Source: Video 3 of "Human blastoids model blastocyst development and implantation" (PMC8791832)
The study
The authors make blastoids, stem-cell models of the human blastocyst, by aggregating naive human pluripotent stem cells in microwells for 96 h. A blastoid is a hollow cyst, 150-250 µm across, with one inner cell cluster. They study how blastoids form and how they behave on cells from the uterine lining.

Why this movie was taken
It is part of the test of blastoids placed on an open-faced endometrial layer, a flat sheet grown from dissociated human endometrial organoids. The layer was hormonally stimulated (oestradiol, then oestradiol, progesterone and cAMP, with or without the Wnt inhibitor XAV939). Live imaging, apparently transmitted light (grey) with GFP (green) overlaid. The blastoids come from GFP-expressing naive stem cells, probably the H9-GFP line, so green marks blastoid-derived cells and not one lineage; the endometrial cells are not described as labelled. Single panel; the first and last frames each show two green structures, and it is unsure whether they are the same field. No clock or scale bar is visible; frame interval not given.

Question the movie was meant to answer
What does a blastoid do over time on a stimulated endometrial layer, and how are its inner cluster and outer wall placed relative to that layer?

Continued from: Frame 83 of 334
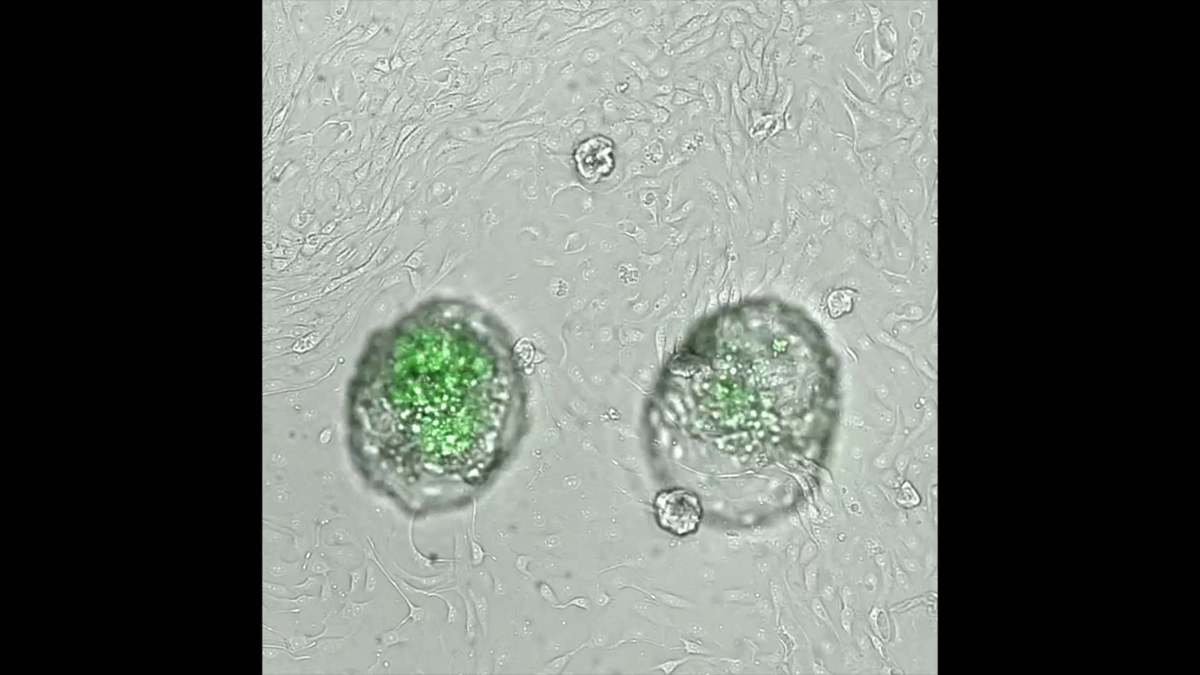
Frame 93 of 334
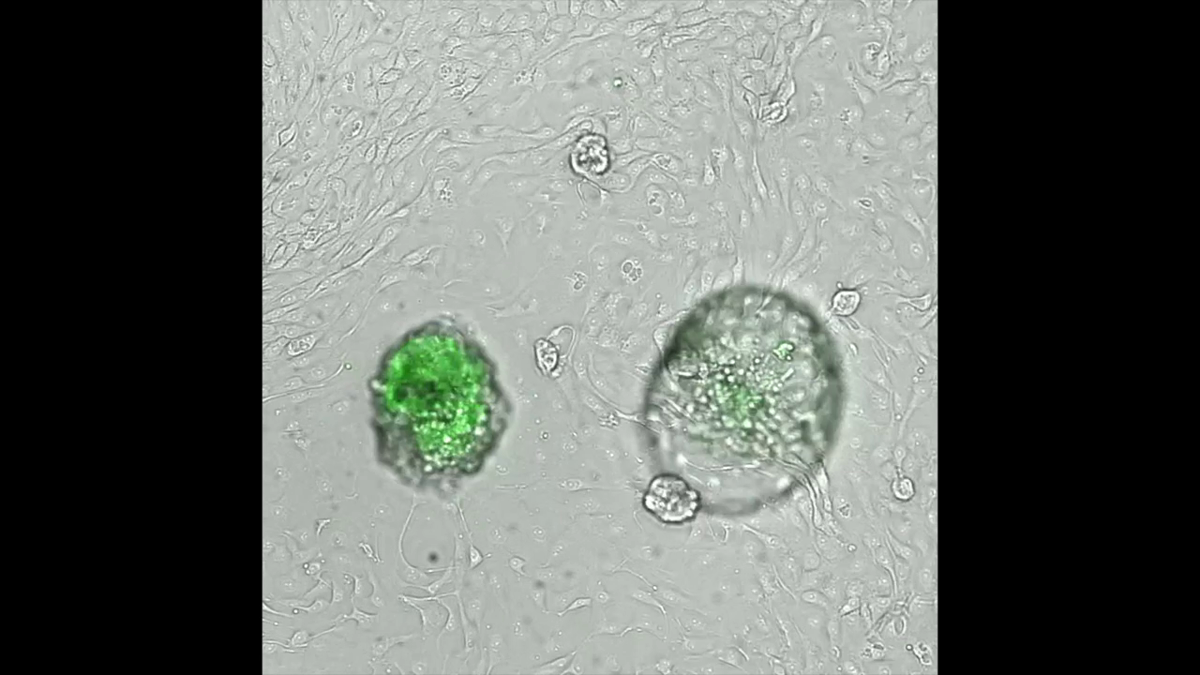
The smaller blastoid suddenly collapses. It nearly holds its size for most of the interval, then loses about a third of its projected area in one step and a little more afterward, ending roughly 40% smaller. The clear pocket vanishes and the wall draws in against the GFP-rich cluster, becoming thick and beaded, which fits rapid fluid escape through a failed seal, perhaps helped by wall contraction. This supports the earlier reading of a pressurised cavity rather than flattening. GFP looks suddenly brighter, yet its total over the blastoid barely changes in that step, so the cells are packing together rather than making more reporter.

Two thin endometrial processes still reach the retreating pale end. They may be stretching while attached, or simply being uncovered from beneath it, so contact there remains tentative. The neighbouring rounded cell parts from the blastoid before the collapse, then extends a curved process, so it is alive.

The larger blastoid becomes slightly rounder, and its dented flank fills out, consistent with resealing and limited refilling. Its granular cluster stays over the endometrial strands; polar contact is unresolved. Neither blastoid spreads cells.

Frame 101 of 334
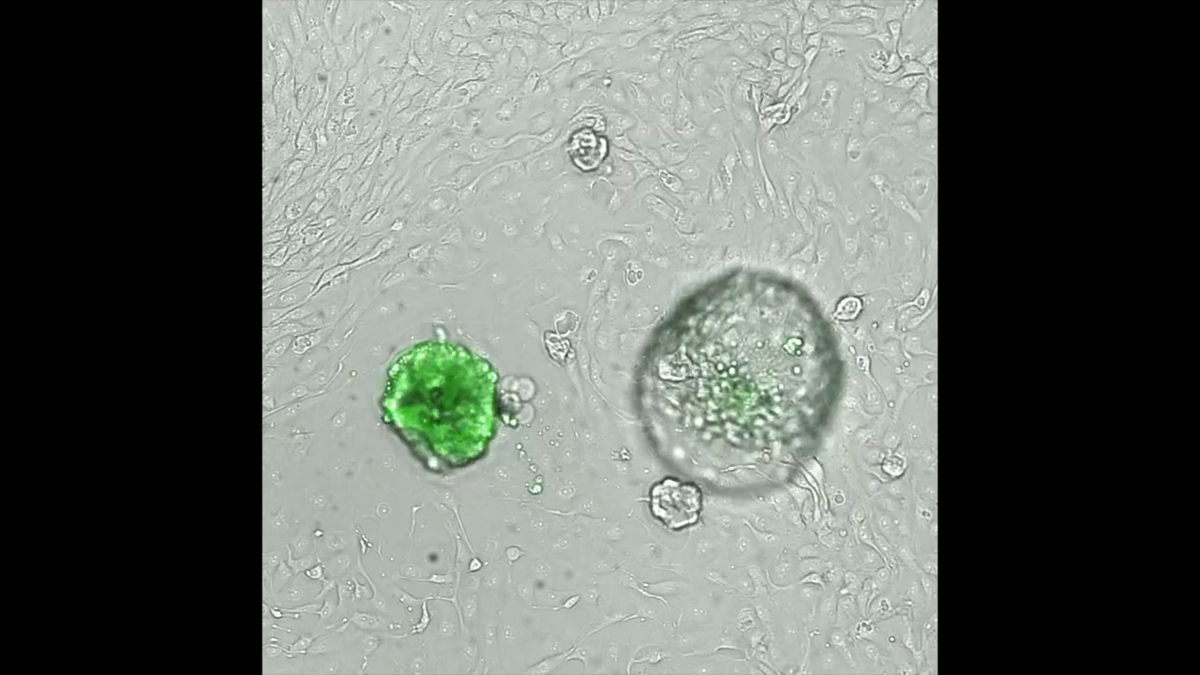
The smaller blastoid collapses a second time, probably through a breach in its wall. It holds steady at first, then within one step loses about a third of its projected area and becomes a compact, GFP-bright ball, with only a thin rim left of its pale end. In the same step, clear rounded bodies appear on its flank and a trail of particles, at least one carrying GFP, lies beyond them. This fits sudden escape of fluid with blastoid-derived cells or debris. The clear bodies then swell, so they are probably blebs or dying cells rather than outgrowing trophectoderm. The two endometrial processes do not follow the retreating wall, so any contact there was weak or absent, which argues against the tentative contact noted earlier.

The larger blastoid stays inflated and rounds slightly. Late in the interval its wall rocks away from the nearly stationary clump at its base, while the granular cluster stays over the sheet, again favouring a small basal hold. Neither blastoid spreads cells.

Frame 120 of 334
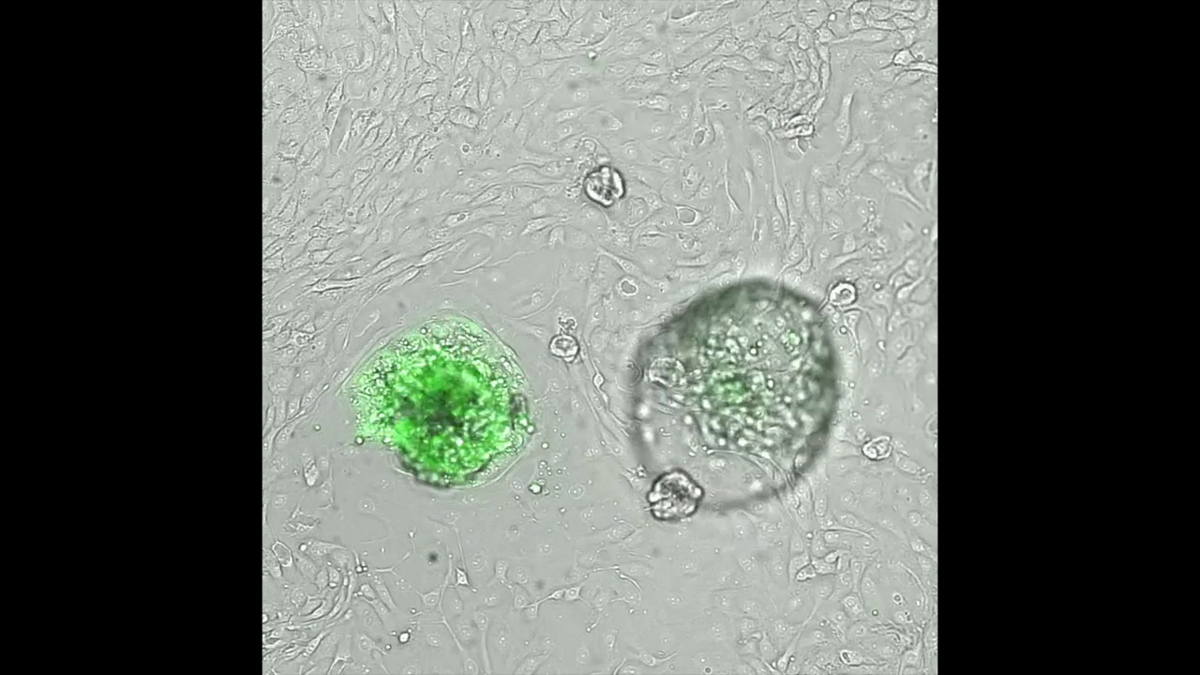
The smaller blastoid now attaches and spreads, the first clear outgrowth in this movie. Soon after its collapse, a thin, granular fringe of GFP-bearing cells emerges along its upper flank, then widens steadily and later reaches furthest at one side, roughly doubling the blastoid's footprint. The fringe is sharp in the plane of the endometrial sheet, so these cells are probably crawling on adhesions rather than being squeezed out. They are probably trophoblast-like, though GFP cannot show lineage. Whether they cross or displace epithelial cells is unclear.

The outgrowth starts opposite the raised, darker rim left by the pale end, hinting that the cluster side attached first, although collapse has blurred that axis. Losing the cavity may have helped by pressing cells onto the sheet, or early adhesion may have torn the wall. The clear bodies on its flank shrink to dark remnants, supporting blebs or dying cells.

The larger blastoid stays inflated and rocks back over the clump near its base, without outgrowth.

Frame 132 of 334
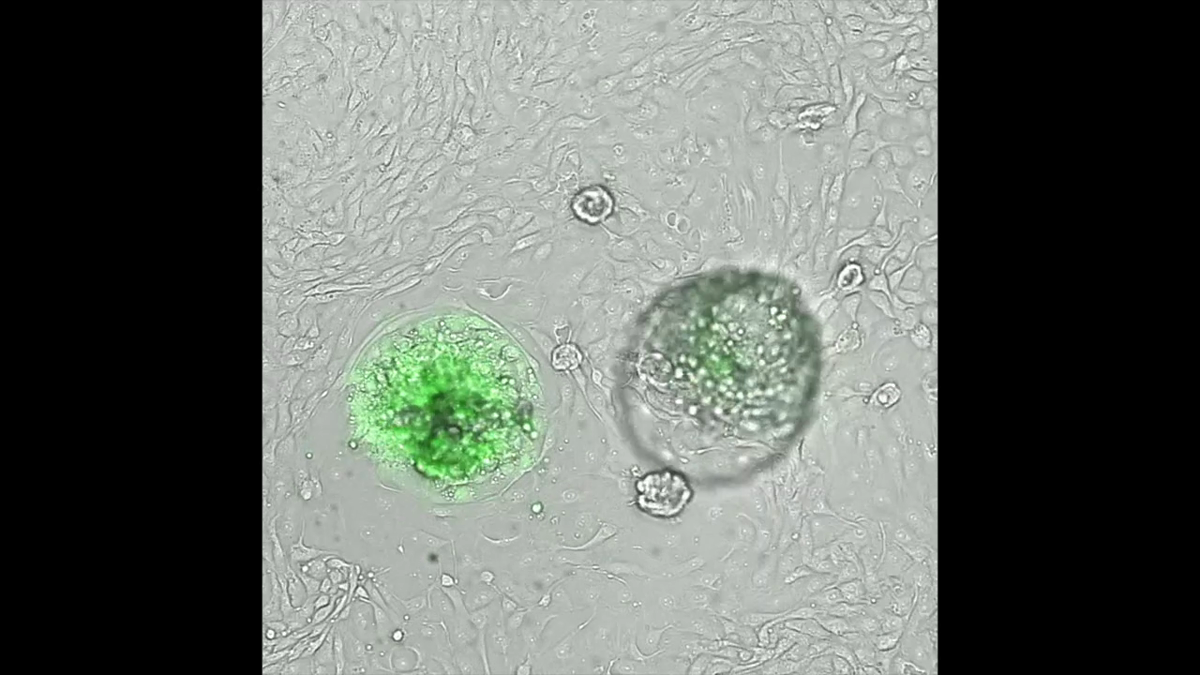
The smaller blastoid's attachment spreads from one side to nearly its whole perimeter. Its GFP-bearing fringe widens steadily, emerging along the lower flank and overtaking the old dark rim by the later frames, and its footprint grows by roughly a fifth. The central mound fades and loosens into granules, as expected if cells leave the pile for a thinner layer, though cell loss could contribute. A smooth, curved border forms at the advancing edge, either a thin leading lamella or endometrial cells pressed into arcs. The edge closes in on the nearby rounded cell, which barely moves, so the cells between are probably displaced or overlapped locally. With outgrowth now on all sides, its starting side says less about polar attachment than I suggested.

The larger blastoid leaks again, mildly: after lengthening slightly, it loses about a tenth of its area in one late step, shrinking along both axes, then rocks toward its neighbour and leaves the basal clump at its rim. Its GFP-bearing cluster follows the wall only about halfway, so the inner cells probably sit nearer the pivot. It stays inflated without outgrowth, so attachment differs between the two blastoids on the same sheet.

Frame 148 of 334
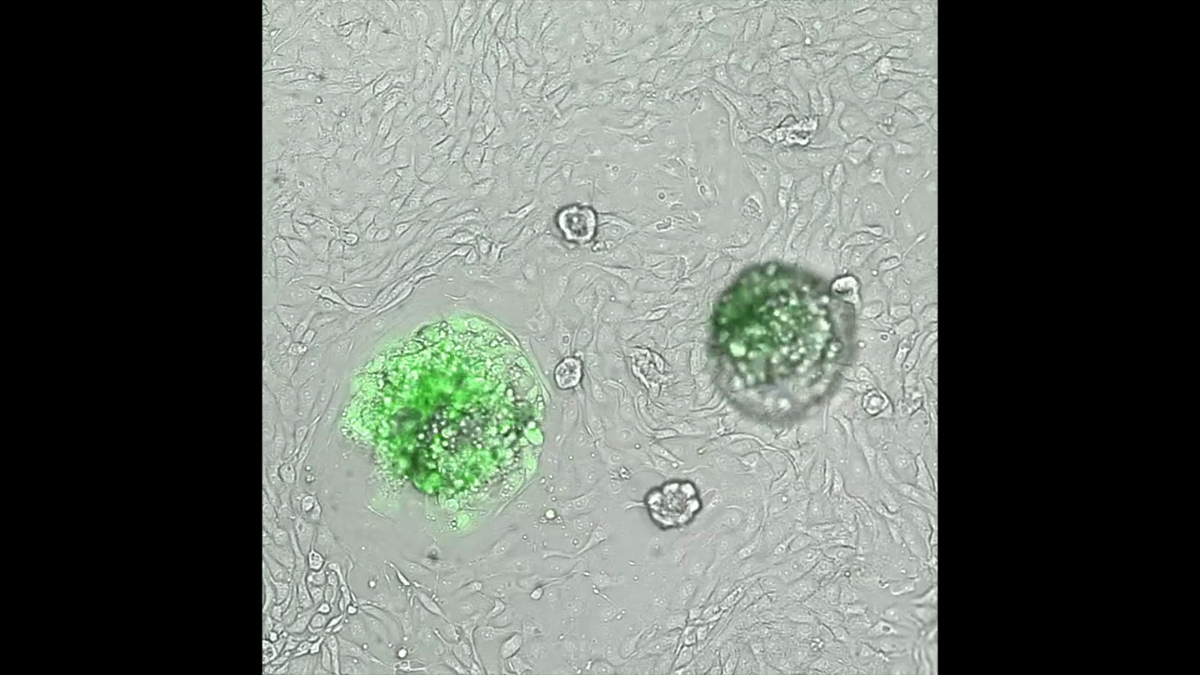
The larger blastoid collapses abruptly, so it had no broad, firm hold on the sheet it covered. It stays inflated for most of the interval, rounding slightly and shifting away from the clump at its flank, then in the last step loses nearly half its projected area. The wall thickens around the inner cells and local GFP intensifies while its total stays the same, so the cells pack together; a pale crescent suggests a small remaining cavity. A wall leak, perhaps with contraction, fits best.

The wall retracts toward its far edge, leaving the clump, the rough raised cells long visible beneath it and the strands on the sheet. They are therefore probably endometrial cells or debris, so their stability never showed a basal hold. The inner cluster is carried along too, though less far than the wall, so any hold beneath it was weak. Remaining contact is more likely on the far side, although the body may simply have rolled there.

The smaller blastoid keeps spreading, but more slowly and unevenly: GFP-bearing cells form ragged lobes along its lower and outer edges while the side facing its neighbour stays smoothly bounded, perhaps confined by endometrial cells. Its mound becomes more granular, through loosening or cell death.

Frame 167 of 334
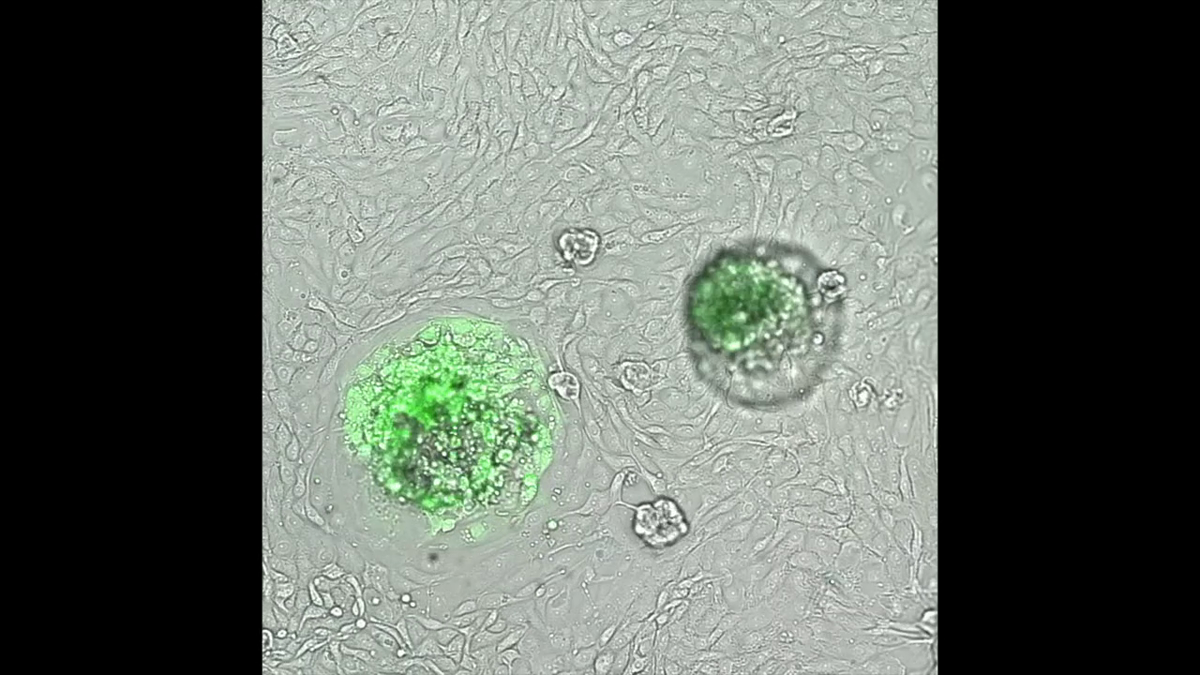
The larger blastoid reseals and refills. Its outline grows steadily by about an eighth in area, while the pale crescent left after collapse widens into a clear cavity and the GFP-bearing cells draw into a compact, off-centre cluster. Tilting alone could expose a crescent, but growth along both axes favours fluid pumped back in behind restored junctions, so the collapse was a reversible leak. The refilling wall advances over the rounded cell at its flank. The cluster-to-cavity axis now lies at least partly along the sheet, so the polar side is not clearly facing it, and no cells spread.

The smaller blastoid does not re-form a cavity. Its ragged lobes largely merge into a rounder, cobblestone-like fringe, which reaches the neighbouring rounded cell, and its footprint gains about a sixth. Its mound thins, darkens and loses GFP centrally, consistent with cells leaving or dying. Endometrial cells beyond this edge align into elongated bundles, probably crowded by the advancing fringe or stretched by their own traction.

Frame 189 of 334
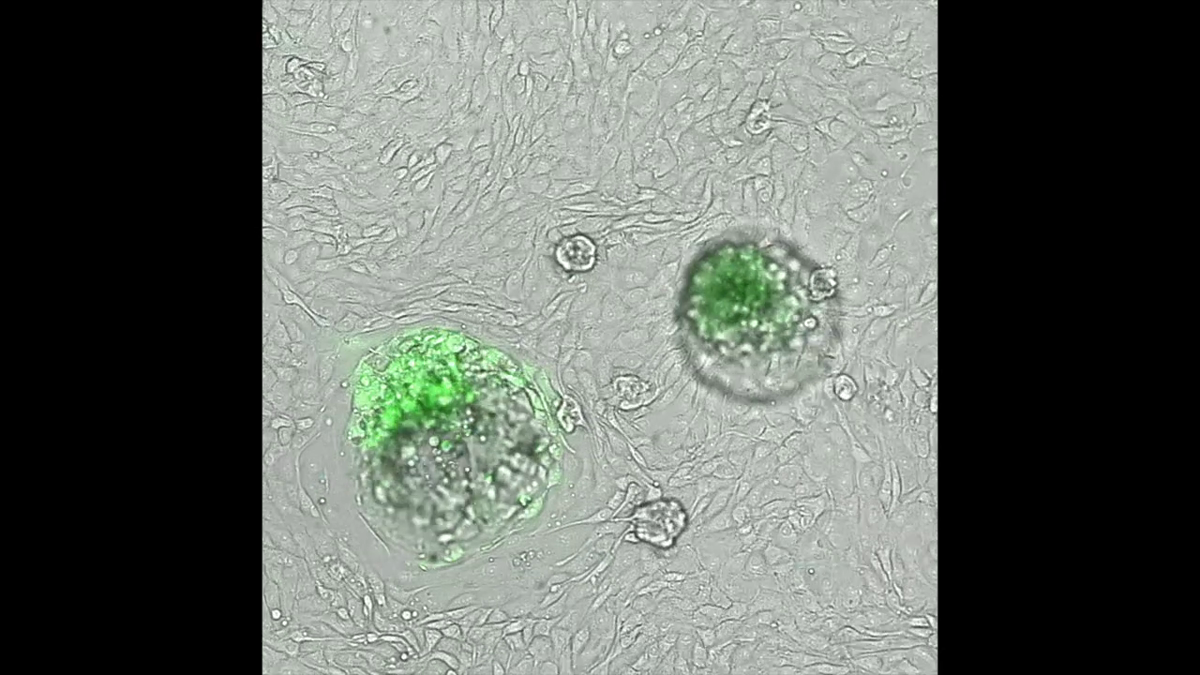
The smaller blastoid's spread tissue divides into a surviving GFP-bearing part and a dark part that has lost most of its GFP. The loss begins toward its neighbour, advances steadily and takes the far lower flank by the end, sparing one broad sector and a thin, broken rim. Total GFP falls by more than a quarter while the other blastoid's does not, so this is not bleaching. Cell death with leaky membranes fits the loose, granular texture, though cells lifting out of focus would also dim it. The dark part blurs while the adjacent epithelium stays sharp, so it is probably doming upward. That weakens my earlier reading of a thinning mound; fluid trapped beneath could raise it, but no clean cavity shows. Net outgrowth has largely stalled and become uneven: late on, a faint GFP streak leaves one corner while cells along the neighbour-facing rim stretch into strands. The rounded endometrial cell there becomes spindle-shaped, probably squeezed or flattening.

The larger blastoid enlarges slightly, its clear cavity widening beside a compact cluster, consistent with continued pumping. It still sends out no cells, and its cluster remains to one side.

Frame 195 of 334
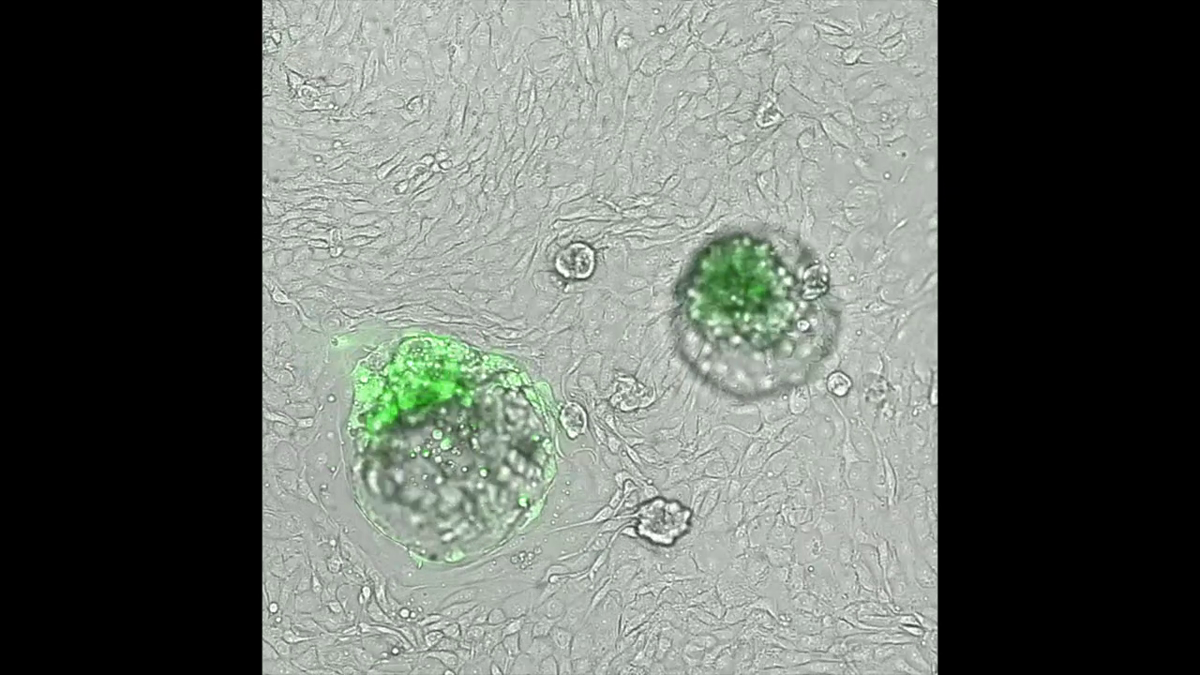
The smaller blastoid's dark part becomes rounder and more blurred while the thin GFP-bearing rim around its lower flank becomes smoother and more continuous. This fits a sheet of blastoid cells doming upward around a flatter, attached margin, perhaps over trapped fluid, and it makes simple disintegration of the dark part less likely, though dying cells may still contribute. The surviving GFP-bearing cells contract into a tighter, brighter band along the dome's edge, more consistent with packing than new expression. Net spreading has stalled, apart from the persistent streak of cells at one corner, which reaches slightly further onto the sheet. The endometrial cell at the neighbour-facing edge plumps from a spindle to an oval, so the squeezing or flattening I suggested was temporary.

The larger blastoid stays inflated without clear growth. Its cluster rounds up and shifts away from the cavity, mainly in one early step, while its wall slides further over the rounded flank cell. Tilting explains this better than cell rearrangement. It remains without outgrowth, its cluster still to one side.

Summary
A blastoid's outer trophectoderm-like epithelium seals and inflates a cavity around an inner cluster; attachment requires some of its cells to adhere to the endometrial sheet. Both blastoids stay in one field throughout. The last new image is at about frame 195; the file then holds it as a still to frame 334, so nothing is known beyond it. Times are frame numbers because the interval is unknown. Up to about frame 81, both blastoids shifted, turned or rocked over a moving endometrial layer while steadily enlarging: projected area about doubled in the initially smaller one and rose by about a third in the larger, probably as fluid was taken in. The smaller one collapsed by frame 93 and again by frame 101. By frame 120, GFP-bearing cells were spreading from one side, and by frame 132 from nearly the whole perimeter. After about frame 167 net spreading stalled, leaving by frame 195 a bright GFP-bearing sector, a thin attached margin and a blurred, GFP-poor part, probably a raised dome. The larger blastoid lost about a fifth of its area near frame 83, a tenth near frame 130 and nearly half near frame 148, then regained a clear cavity by frames 167-189. It showed no outgrowth.

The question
The movie answers this partly. It clearly shows that a blastoid can settle, lose its cavity and spread GFP-bearing cells on stimulated endometrium (frames 101, 120 and 132), while another on the same sheet does not spread through frame 195. Placement is not resolved. A commentary on this blastoid study reports attachment through the polar side, only on hormone-stimulated layers (PMC8760366). Two observations here are compatible with that. The spreading blastoid's outgrowth first appeared opposite the old pale end (frame 120), hinting at cluster-side attachment, though collapse and later all-round spreading blur it. While inflated, the larger blastoid's wall repeatedly swung over the sheet as its inner granules moved less (for example frames 16-20, 101 and 132), so the cluster probably sat low, near the pivot; in the companion movie of polarly attached blastoids under pipetted flow, one blastoid likewise keeps its cluster fixed while the dome sways. Any such hold was weak, because the collapse at frame 148 carried the cluster along, and by frame 195 it lies to one side. A top view with unlabelled lineages cannot establish polar contact or trophoblast identity.

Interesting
Collapse preceded outgrowth in the blastoid that spread (frames 93-120). Deflation may press cells onto the sheet, or early adhesion may tear the wall. In human blastocysts on an endometrial cell line, collapsed embryos were also more often invasive than expanded ones (PMC9398450). The order is clear, but causation is weak: the other blastoid deflated three times without spreading. Puncturing blastoids or blocking ion pumping, then scoring attachment, would test it.

The spread tissue separated into a GFP-rich sector and a GFP-poor region with a thin GFP-bearing rim (frames 189-195). Its total GFP fell while the other blastoid's did not, which argues against bleaching. Local death, focus loss or doming over trapped fluid remain possible. The separation is clear; its cause is uncertain. Confocal stacks with a death dye and lineage markers would distinguish these.

Endometrial cells formed smooth arcs around the outgrowth and aligned beyond it (frames 132-167), so they may be displaced or may confine it. I am moderately sure of the rearrangement, but not of who drives it. Labelling endometrial membranes, measuring traction and inhibiting contractility in each partner separately would help.

